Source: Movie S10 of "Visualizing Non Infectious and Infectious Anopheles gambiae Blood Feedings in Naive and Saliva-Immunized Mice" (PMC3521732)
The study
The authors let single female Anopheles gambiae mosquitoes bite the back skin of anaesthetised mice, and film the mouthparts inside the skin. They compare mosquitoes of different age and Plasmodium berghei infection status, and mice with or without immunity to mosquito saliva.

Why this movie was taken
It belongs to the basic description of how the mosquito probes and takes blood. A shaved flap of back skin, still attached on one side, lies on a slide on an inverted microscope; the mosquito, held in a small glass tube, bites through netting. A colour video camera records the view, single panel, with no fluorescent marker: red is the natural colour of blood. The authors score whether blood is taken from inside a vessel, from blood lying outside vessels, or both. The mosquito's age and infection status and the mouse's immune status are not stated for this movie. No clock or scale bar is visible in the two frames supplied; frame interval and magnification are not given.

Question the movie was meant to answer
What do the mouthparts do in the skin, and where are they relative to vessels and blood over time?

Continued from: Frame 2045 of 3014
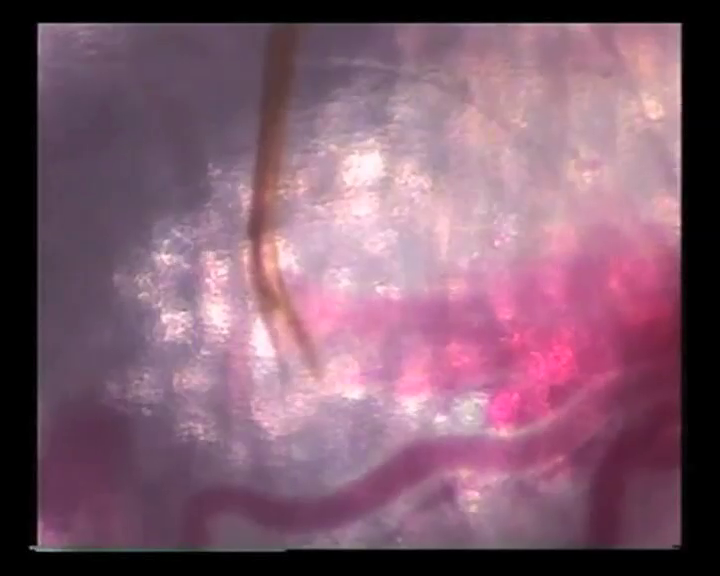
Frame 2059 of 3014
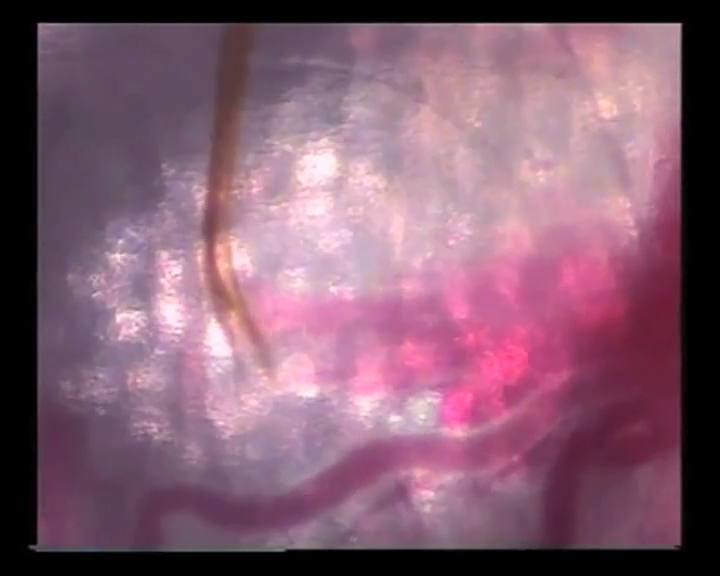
The mosquito holds her bent fascicle still, and the steering seen over the last interval has paused. Base, elbow and tip shift by the same amount as the fat-like outlines and the curved vessel, so the skin or view has slid and she has neither advanced nor withdrawn.

The slide uncovers a dense, dark mass of blood at the far end of the stained tongue. Blood grades from this thick mass to a thin pale stain near the fascicle, which suggests that it spread outward from there through loose tissue and did not leak at the present tip. This supports the idea that she is working at the fringe of an earlier haemorrhage, probably the original one, though the connecting landmarks are not all in view.

The curved vessel and the second broad vessel both run up to or under the mass, still filled, so either could be the source. The tip remains in weakly stained tissue outside any resolved lumen, and intake remains unproven.

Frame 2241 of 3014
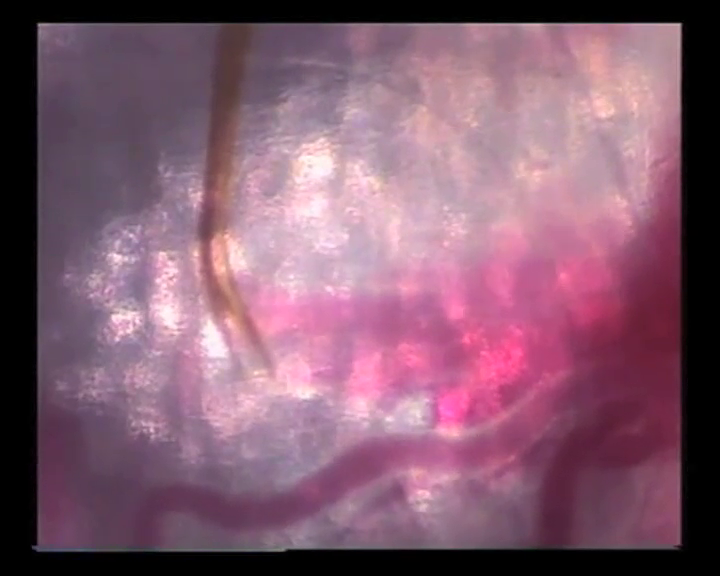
The mosquito keeps her bent fascicle parked at the fringe of the haemorrhage for the whole interval, her longest visible hold since she steered toward the blood. Base, elbow and tip keep their places against the fat-like outlines, apart from a slight shift shared by the whole skin, so she is neither casting nor pushing deeper. The hold would suit sipping seeped blood or drawing from a small vessel below the focal plane, but a rest or salivation would look the same.

The blood around her does not recede. The tongue beside the shaft instead becomes slightly richer, and a faint blood-tinted streak on the other side of the tip grows a little clearer. Slow seepage, or a small vessel filling, could explain this, though sharper focus may contribute. Any intake from this stain must therefore be too small to see or matched by fresh seepage. The curved vessel keeps its calibre, and feeding remains unproven.

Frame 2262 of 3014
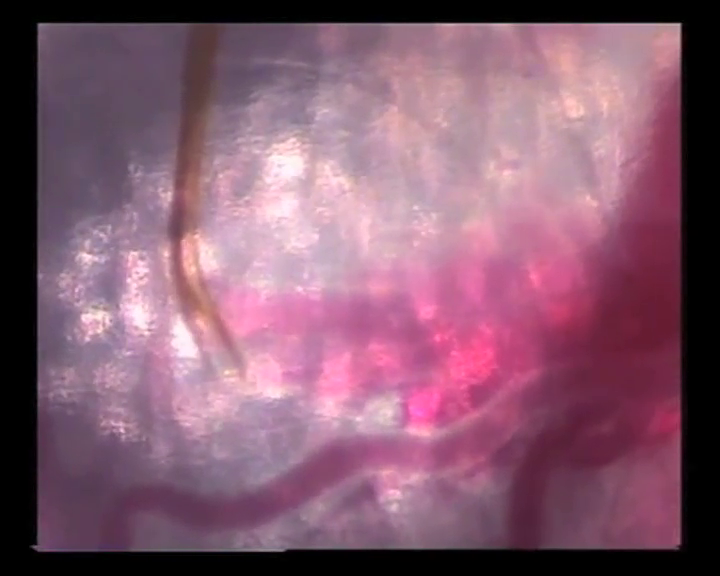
The mosquito keeps her fascicle parked, extending the hold from the last note. Its base, elbow and tip travel with the fat-like outlines and the curved vessel by almost the same amount, so the skin or view has slid and she has neither probed nor withdrawn. The faint strand diverging from the main shaft keeps its place too. It could be a resting stylet or the edge of an old track, but nothing slides along it now.

The slide shows more of the dense haemorrhage and of the second broad vessel, which makes a tight loop beneath or along its edge and stays filled. This loop, with the curved vessel running past it and a clear fat-like outline nearby, matches the arrangement at the stalled end of the first bleed. She is therefore very probably working just beyond that end of the same haemorrhage, beside the paler companion vessel. Blood close to the loop makes the broad vessel a possible source, though overlap hides any puncture. The bright blood patch beyond it is newly in view, not new bleeding. The stain next to the tip neither drains nor clearly spreads, so she could be resting, salivating or sipping too little to see, and feeding remains unproven.

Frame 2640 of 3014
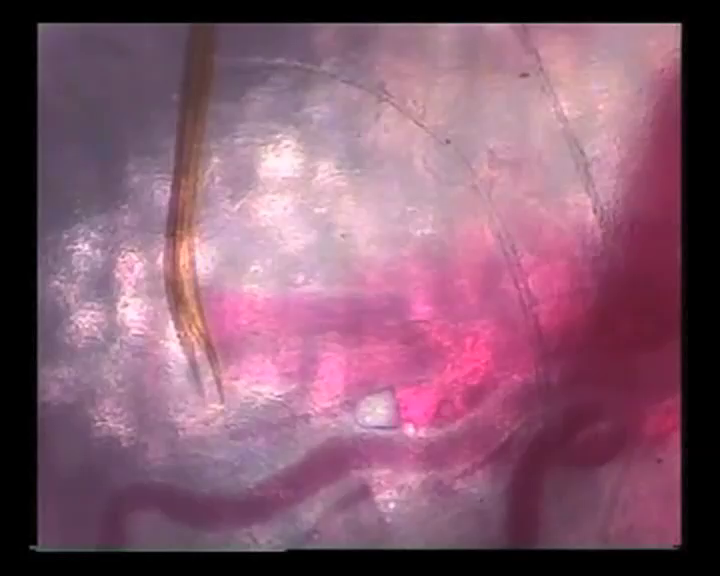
The mosquito ends her long hold by relaxing the bend in her fascicle. For most of the interval base, elbow and tips stay put, then late on the distal part straightens, swinging away from the blood tongue and reaching slightly farther toward the companion vessel. That vessel and nearby fat-like outlines hardly move, so this is her own steering, and resumed searching fits better than settled feeding in a lumen.

Better focus now shows the fascicle ending as two tapered prongs from one lengthwise-striped shaft. Both shift as it straightens, and the gap between them narrows. The fainter strand is therefore very probably a second stylet, not the old track I offered as an alternative. One may be the labrum, which carries the food canal, but I cannot assign them.

The fine beaded threads crossing toward the haemorrhage come into focus and are probably nerves, fibres or tiny vessels. The stain does not drain; near the tips it even deepens slightly while distant tissue stays constant, probably by slow seepage, with sharper focus contributing. Both tips lie short of the still-filled companion vessel, and intake remains unproven.

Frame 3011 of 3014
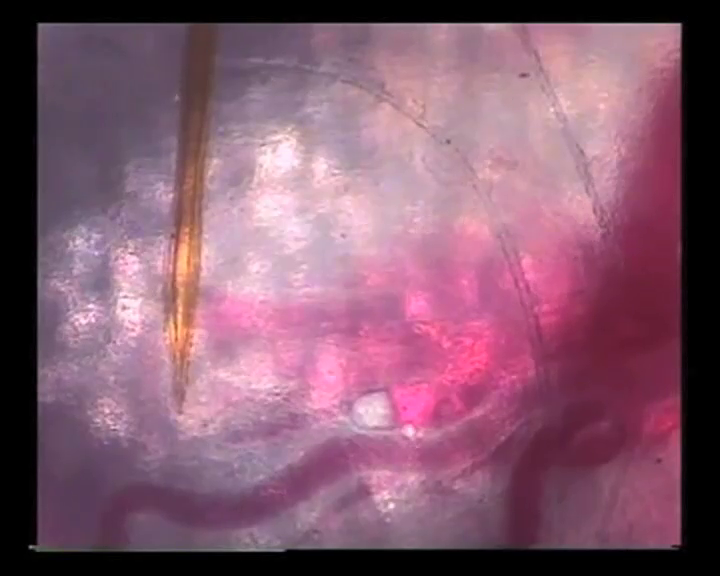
The mosquito abandons her bent posture and returns to probing with two pull-backs, each followed by a fresh extension. After holding the bend, she briefly draws the fascicle back, then re-extends it along a straight line, away from the blood tongue, and the two prongs are now one narrow point. The stylets have probably come back together, though rotation could hide one behind the other. She holds this straight line for a while, then draws the tip well back toward the fat-like tissue and pushes it out again to nearly its former depth, angled slightly away from the blood. The companion vessel barely moves, so these are her own strokes.

The tongue stays rich through the straight hold, then pales beside the shaft as she withdraws and keeps paling slightly afterwards, while distant tissue does not change. Intake could contribute, but relaxing tissue, redistributed blood or changed focus fits at least as well; the nearby clear outline also rounds up. The dense haemorrhage does not visibly shrink and the companion vessel remains filled, with the tip short of it. The movie therefore closes on renewed searching at the haemorrhage's fringe, and feeding remains unproven.

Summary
An anopheline blood meal depends on a flexible bundle of six stylets (fascicle; PMC4625056) finding blood in perfused skin. Times are frame numbers, as no clock is shown.

The skin first appears intact, with filled vessels (1). At another patch, the fascicle overlies a large vessel, and blood escapes there (85). The vessel is briefly pinched beneath the bent fascicle (145–181) and refills, while the pool swells into a dome (463), then spreads along the vessels as a spindle (512–890). Meanwhile the mosquito bends, casts and withdraws. Twice she reaches a second vessel (about 757–805 and 979–991), and her retreat tugs the tissue there; after the second cast the tissue beside it stays bloodier (1079). She then sweeps her tip back and forth inside the pool at least eight times (1087–1231). No fascicle is visible from about 1243 until a cut after 1675, and the bleed's edge at one end stalls (1527–1674).

After the cut, a fascicle is visible beyond that end of the bleed (1758). A looped vessel, its paler companion and a clear fat-like outline recur, so this is very probably the same haemorrhage. She steers the tip toward blood (1821–2045), holds it (2059–2262), then straightens, withdraws and re-extends twice (2640–3011). The blood beside her deepens slightly during the hold and pales after her last pull-back.

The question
The movie answers partly. It clearly shows mouthparts that bend, cast, sweep, hold, retract and re-thrust: compare the short tip inside the pool at 1079, the bent fascicle at 2045 and the straight one at 3011. It also shows their surroundings: over a large vessel (85), within extravasated blood (890 and 1079–1231), at a second vessel (805 and 991), and at the haemorrhage's fringe, short of the nearest resolved vessel (1821–3011).

It does not show which source she drank from. No tip is resolved inside a lumen, no blood is seen moving in the shaft, and neither vessels nor pool visibly drain. Paling near the shaft at the end is ambiguous. Pool feeding was possible; neither pool nor vessel feeding is proven.

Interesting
1. The fascicle bends mainly near its end and shows two prongs when bent (2045, 2640), which become one point when it is re-extended straight (2749–3011). Differential sliding of stylets could steer it. Confidence: high for the bend, moderate for separate stylets, low for the mechanism. Test: high-speed imaging with individually labelled stylets, or stylet ablation.

2. She bends toward escaped blood and holds there, yet later turns away. In other work the labrum, which has sense organs at its tip, appears to make oriented movements toward vessels (PMC4625056), so blood-borne cues might guide it here; one animal could do this by chance. Confidence: low. Test: compare bending toward local injections of blood, plasma, ATP or saline, with tip sensilla intact or disrupted.

3. The bleed spreads along vessels, then stalls at one end (1527–1674), while nearby vessels stay filled. Loose tissue planes may channel blood until pressure or clotting limits leakage, and her tugging and sweeping may open these planes. Confidence: high for the shape and the local stall, low for the causes. Test: fluorescent plasma, fibrin and platelet imaging with tissue-pressure measurements, comparing bites with or without saliva.

